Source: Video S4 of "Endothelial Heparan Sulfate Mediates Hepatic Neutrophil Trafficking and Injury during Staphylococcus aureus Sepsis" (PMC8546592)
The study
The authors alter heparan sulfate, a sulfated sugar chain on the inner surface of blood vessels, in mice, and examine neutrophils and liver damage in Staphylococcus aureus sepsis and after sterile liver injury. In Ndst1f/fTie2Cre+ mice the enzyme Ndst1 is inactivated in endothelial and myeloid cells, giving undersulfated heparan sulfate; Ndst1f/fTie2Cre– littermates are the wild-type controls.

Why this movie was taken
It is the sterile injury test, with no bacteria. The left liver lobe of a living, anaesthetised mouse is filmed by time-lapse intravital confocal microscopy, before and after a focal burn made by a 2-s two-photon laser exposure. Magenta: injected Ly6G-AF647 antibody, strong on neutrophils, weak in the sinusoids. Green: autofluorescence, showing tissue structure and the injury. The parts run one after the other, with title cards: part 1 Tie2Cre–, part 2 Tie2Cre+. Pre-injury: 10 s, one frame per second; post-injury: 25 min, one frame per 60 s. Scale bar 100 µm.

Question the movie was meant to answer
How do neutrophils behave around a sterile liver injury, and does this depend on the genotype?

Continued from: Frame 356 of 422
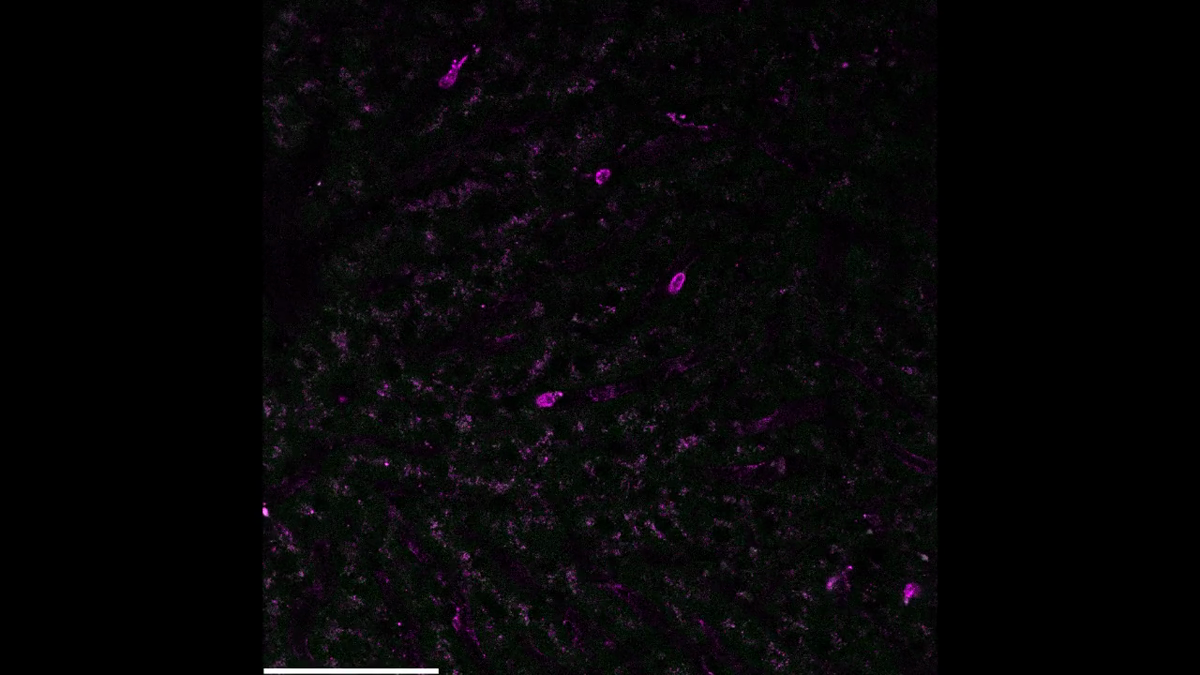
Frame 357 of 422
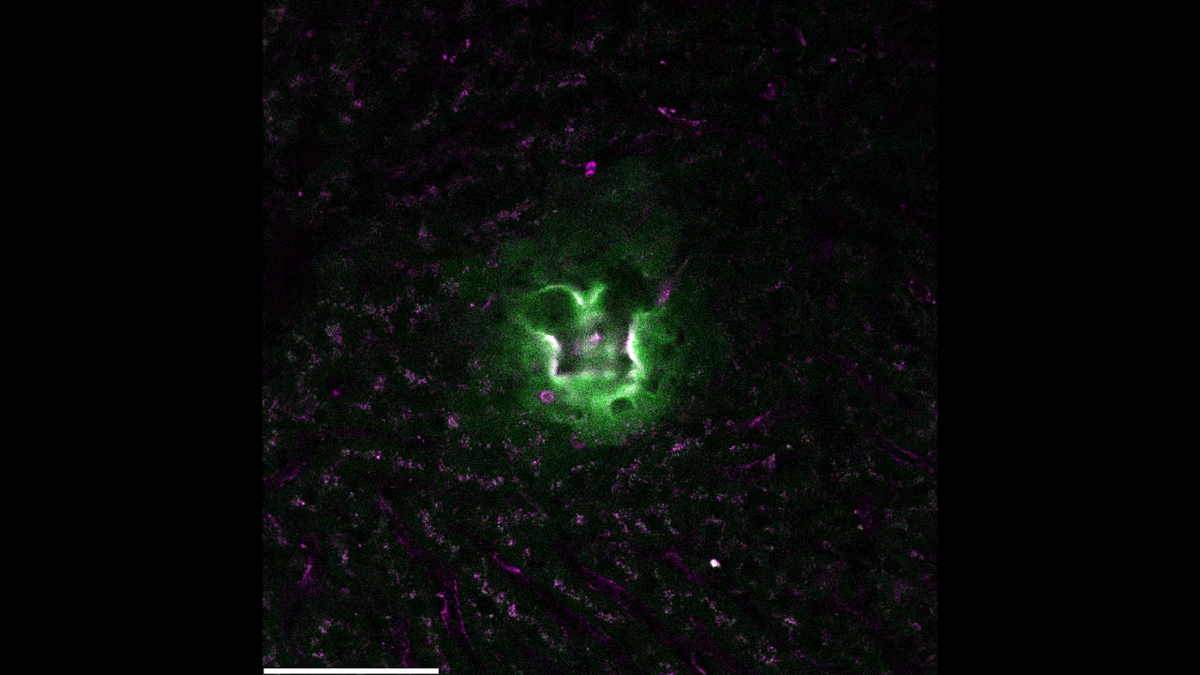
The laser has now killed a patch of the Tie2Cre+ liver, leaving a core roughly 50 µm wide, similar in scale to the control's. Intense autofluorescence rims it, probably from heat-altered protein, and fades outward through surviving tissue. Its straight lower sides probably follow the scanned area, while rounded dark lobes above may be torn or vaporised tissue.

Three resting neutrophils can be matched to their earlier positions, so their closeness to the burn is chance rather than recruitment, and it gives this liver a head start over the control. The nearest, about 12 µm from the rim, has changed from a knobbed shape to a sphere with a faint Ly6G outline. The oval one is blurred, dimmer and about 10 µm closer. Heat damage, tissue shrinkage or defocus could explain both, so crawling is not shown. The third, some 70 µm away, now looks two-lobed. The fourth, which had been stretching beside its forked tail, is gone although the granules next to it are still in place. It probably crawled or was carried away before filming resumed, and two small Ly6G-positive spots remain near its place.

The two late-appearing cells vanish as the autofluorescent granule returns, supporting a depth shift. Core signal positive in both channels is probably burned material.

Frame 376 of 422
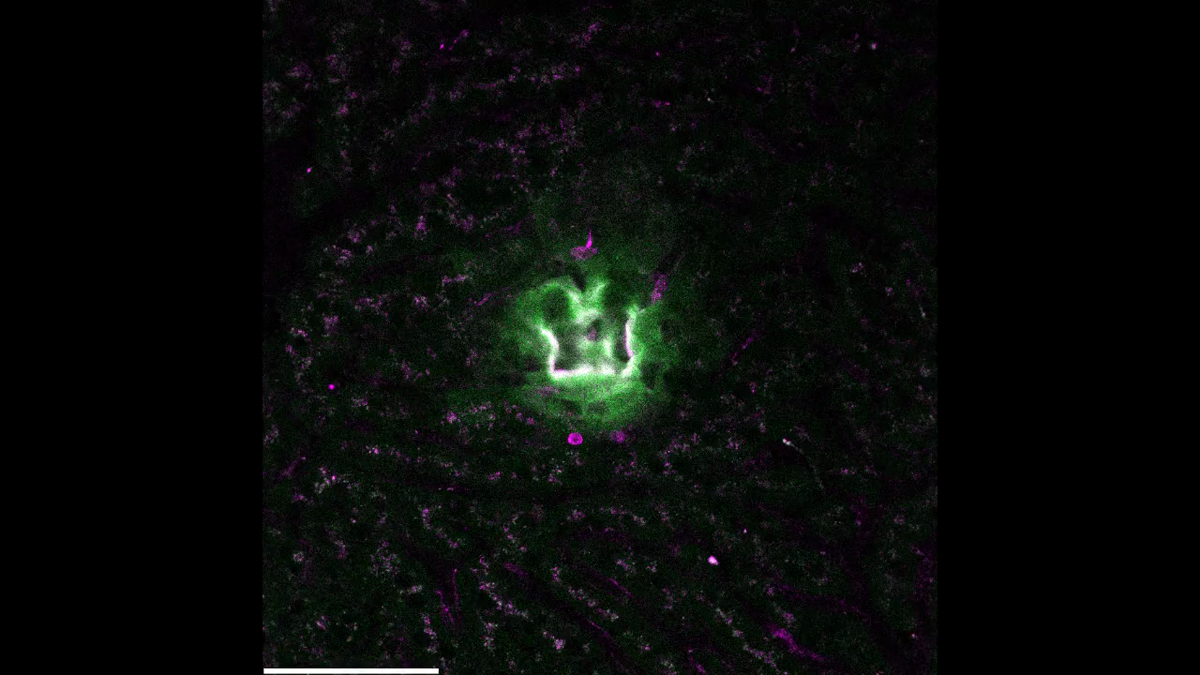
A neutrophil in the Tie2Cre+ liver crawls straight toward the burn, so undersulfated heparan sulfate does not abolish directed migration. The two-lobed cell first extends a process toward the injury, then its body follows over about 50 µm in about eight minutes, pausing briefly midway and ending within about 15 µm of the rim. It advances with a broad, dim front and a narrow, strongly Ly6G-positive tail, probably the uropod, where actin flow often gathers antibody-bound surface proteins. Its polarity and direction fit a chemoattractant gradient, probably followed inside a sinusoid. It starts sooner than the first control cell, but its average of about 6 µm per minute is no faster, and one cell proves no genotype difference.

The spherical and oval neutrophils near the rim hold their places, which supports heat damage or firm trapping. The sphere fades only in the last view, when the burn's outline also changes, so a depth shift probably hides it. Another neutrophil sharpens just below the injury early on and stays put; its late neighbour may have been revealed by the same shift.

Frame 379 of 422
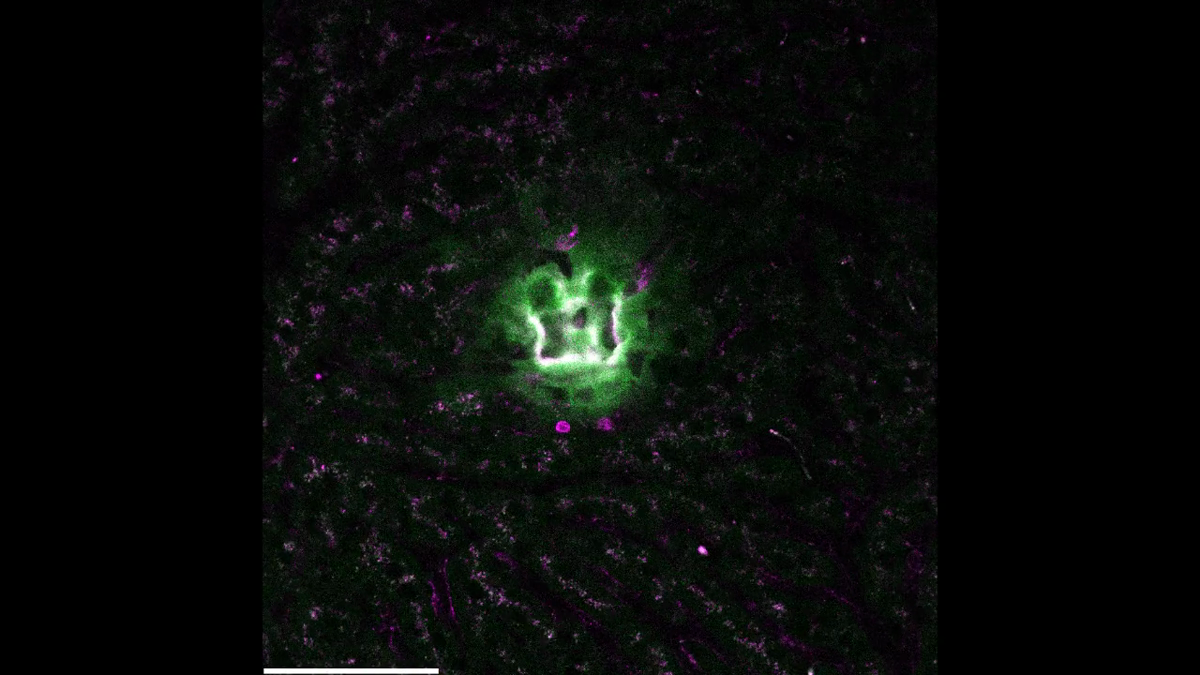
The migrating neutrophil of the Tie2Cre+ liver pauses and reshapes rather than advancing during what is probably a single minute. The whole field slides about 10 µm, almost certainly from breathing, and measured against the burn the cell's front moves only about 3 µm, mostly sideways along the rim. Its broad, transverse front becomes narrower and oblique, while the strongly Ly6G-positive tail looks shorter, so the cell still appears polarised. It may be retracting its uropod and testing a new direction, or meeting a barrier: a dark, curved space now lies between it and the injury, perhaps a torn gap or a damaged vessel.

The oval neutrophil at the rim and the round one below the burn keep their places in the tissue. The round cell's neighbour persists, confirming a real cell but not its arrival. The burn's upper dark lobes look more complete, so a small depth change probably contributes to these shape differences. No swarm has formed.

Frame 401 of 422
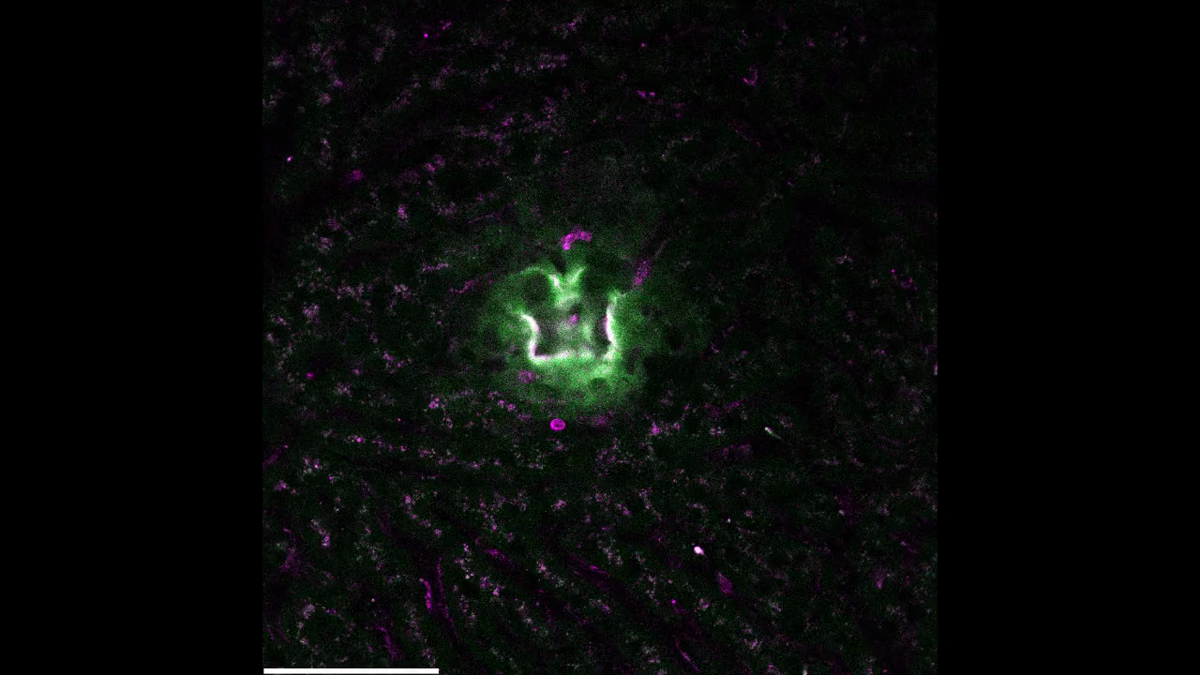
The leading neutrophil of the Tie2Cre+ liver stays active but stops approaching the dead tissue. Over about nine minutes it gathers into a broad, compact body, draws out obliquely with one end toward the burn, and finally bends into an arch. Measured against the burn it gains almost nothing, moving under 10 µm along the rim. This reshaping without progress fits a living cell probing a barrier, or a local cue that now tells it to stop.

The oval and round neutrophils still hold their places. The spherical neutrophil at the rim, lost from view by the last of the approach, shows again as a rounded Ly6G patch in exactly its former place, while a core spot sharpens and the round cell's neighbour fades. The focal depth has therefore shifted, and the sphere never left, which strengthens heat damage or trapping.

Farther out, one neutrophil lodges about 11 min after the burn, some 160 µm from its centre, and keeps nearly the same place. Two others appear in a single view and are gone in the next although the tissue around them still matches, so they probably travelled on through perfused sinusoids. No swarm forms, as in the control.

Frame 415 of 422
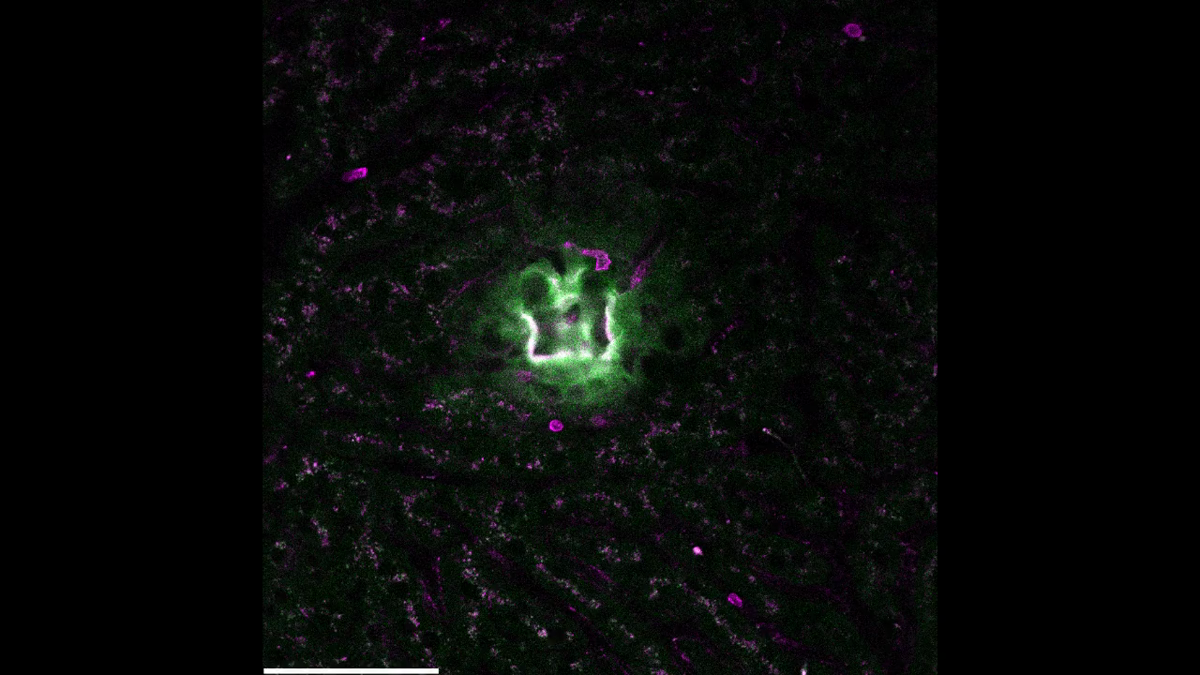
The leading neutrophil of the Tie2Cre+ liver moves again, so its stop was a pause, not the end of its approach. It first draws out and then shrinks to about half its visible area, before a broader, dimmer body emerges beside it and extends about 20 µm along the burn, curving inward to the edge of an upper dark lobe. A small, strongly Ly6G-positive spot hardly moves and a thin neck joins it to the body, as expected for an anchored uropod behind a leading front that skirts a barrier. The body probably passed through another depth; a second neutrophil touching the first is not excluded.

More neutrophils now show far from the injury. One, about 200 µm from the rim, keeps its place once it appears, and the one lodged earlier, some 160 µm from the burn's centre, still holds. Another, about 160 µm from the centre on a different side, elongates and moves several micrometres away from the burn, while one more is seen in a single view only. Sinusoidal arrest thus still occurs with undersulfated heparan sulfate, but no other neutrophil is seen approaching, and the spherical, oval and round cells near the burn have not moved.

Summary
In the liver, neutrophils reach damaged tissue largely by arresting in sinusoids and crawling toward it; in sinusoids this arrest needs no rolling step and little selectin (PMC4330908). From other work, dying cells start this with danger signals and chemoattractants, and sulfated heparan sulfate may help present the chemokines. None of these molecules is visible here.

During the 10 s baselines, both livers held about three to six neutrophils. The burn then killed a core roughly 50 µm wide in each. In the Tie2Cre– liver, at least four neutrophils advanced: one or a pair stretched to the rim by about 13 min, one crawled along a curved path of about 60–70 µm to the rim between about 8 and 14 min, one advanced about 30 µm on another side, and one moved in from roughly 120 µm away. Another arrived at about 23 min and two were paired at the rim at about 25 min. Nearby hepatocytes slowly took on diffuse Ly6G signal.

In the Tie2Cre+ liver, three neutrophils were already nearby. One crawled about 50 µm toward the burn within about 8 min, paused until about 21 min, then extended along the border by about 24 min. No other was seen to approach: cells near the rim kept their places, and distant ones lodged, passed or moved slightly away. I saw no dense swarm in either liver. Post-injury times come from counting the one-per-minute images.

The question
The movie answers this partly. Neutrophils arrest, polarise and crawl individually to the edge of a sterile burn, and some pause there (frames 178, 192 and 207 for Tie2Cre–; 376, 401 and 415 for Tie2Cre+). Directed migration is therefore possible after Ndst1 loss in endothelial and myeloid cells, but fewer neutrophils made it here: at least four approached from several directions in the control, and only one did in Tie2Cre+. This fits weaker recruitment with undersulfated heparan sulfate, but does not prove it. There is one field per genotype, few cells, a shifting optical plane, and two or three Tie2Cre+ cells near the burn may have been heat-damaged (frame 357). Several fields and mice with cell counts and tracks are needed. Bacterial sepsis is not tested here.

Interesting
1. Hepatocytes just outside the Tie2Cre– burn filled with diffuse signal while their nuclei stayed dark (frame 178). In one, Ly6G signal more than doubled within about ten minutes while autofluorescence hardly changed, so antibody entry after delayed loss of membrane integrity is the likelier reading. I found no comparable filling around the Tie2Cre+ burn. Injecting propidium iodide and a control antibody carrying the same dye would test it.

2. The leading Tie2Cre+ neutrophil stalled near the rim, then curved along it from a nearly fixed, Ly6G-rich spot (frames 401–415). This could be an anchored uropod behind a front skirting a barrier. The stall and reshaping are fairly certain; the barrier and the identity as one cell are not. Z-stacks with labelled endothelium and plasma would show whether a blocked sinusoid redirects it.

3. Three Tie2Cre+ neutrophils close to the burn, a sphere and an oval at the rim and a round cell below it, stayed put while the other crawled (frames 357–415). The sphere went out of focus and returned in the same place. They may be heat-injured, trapped or unresponsive; I am confident only that they did not migrate. A viability dye, calcium reporter and flow tracer could distinguish these.

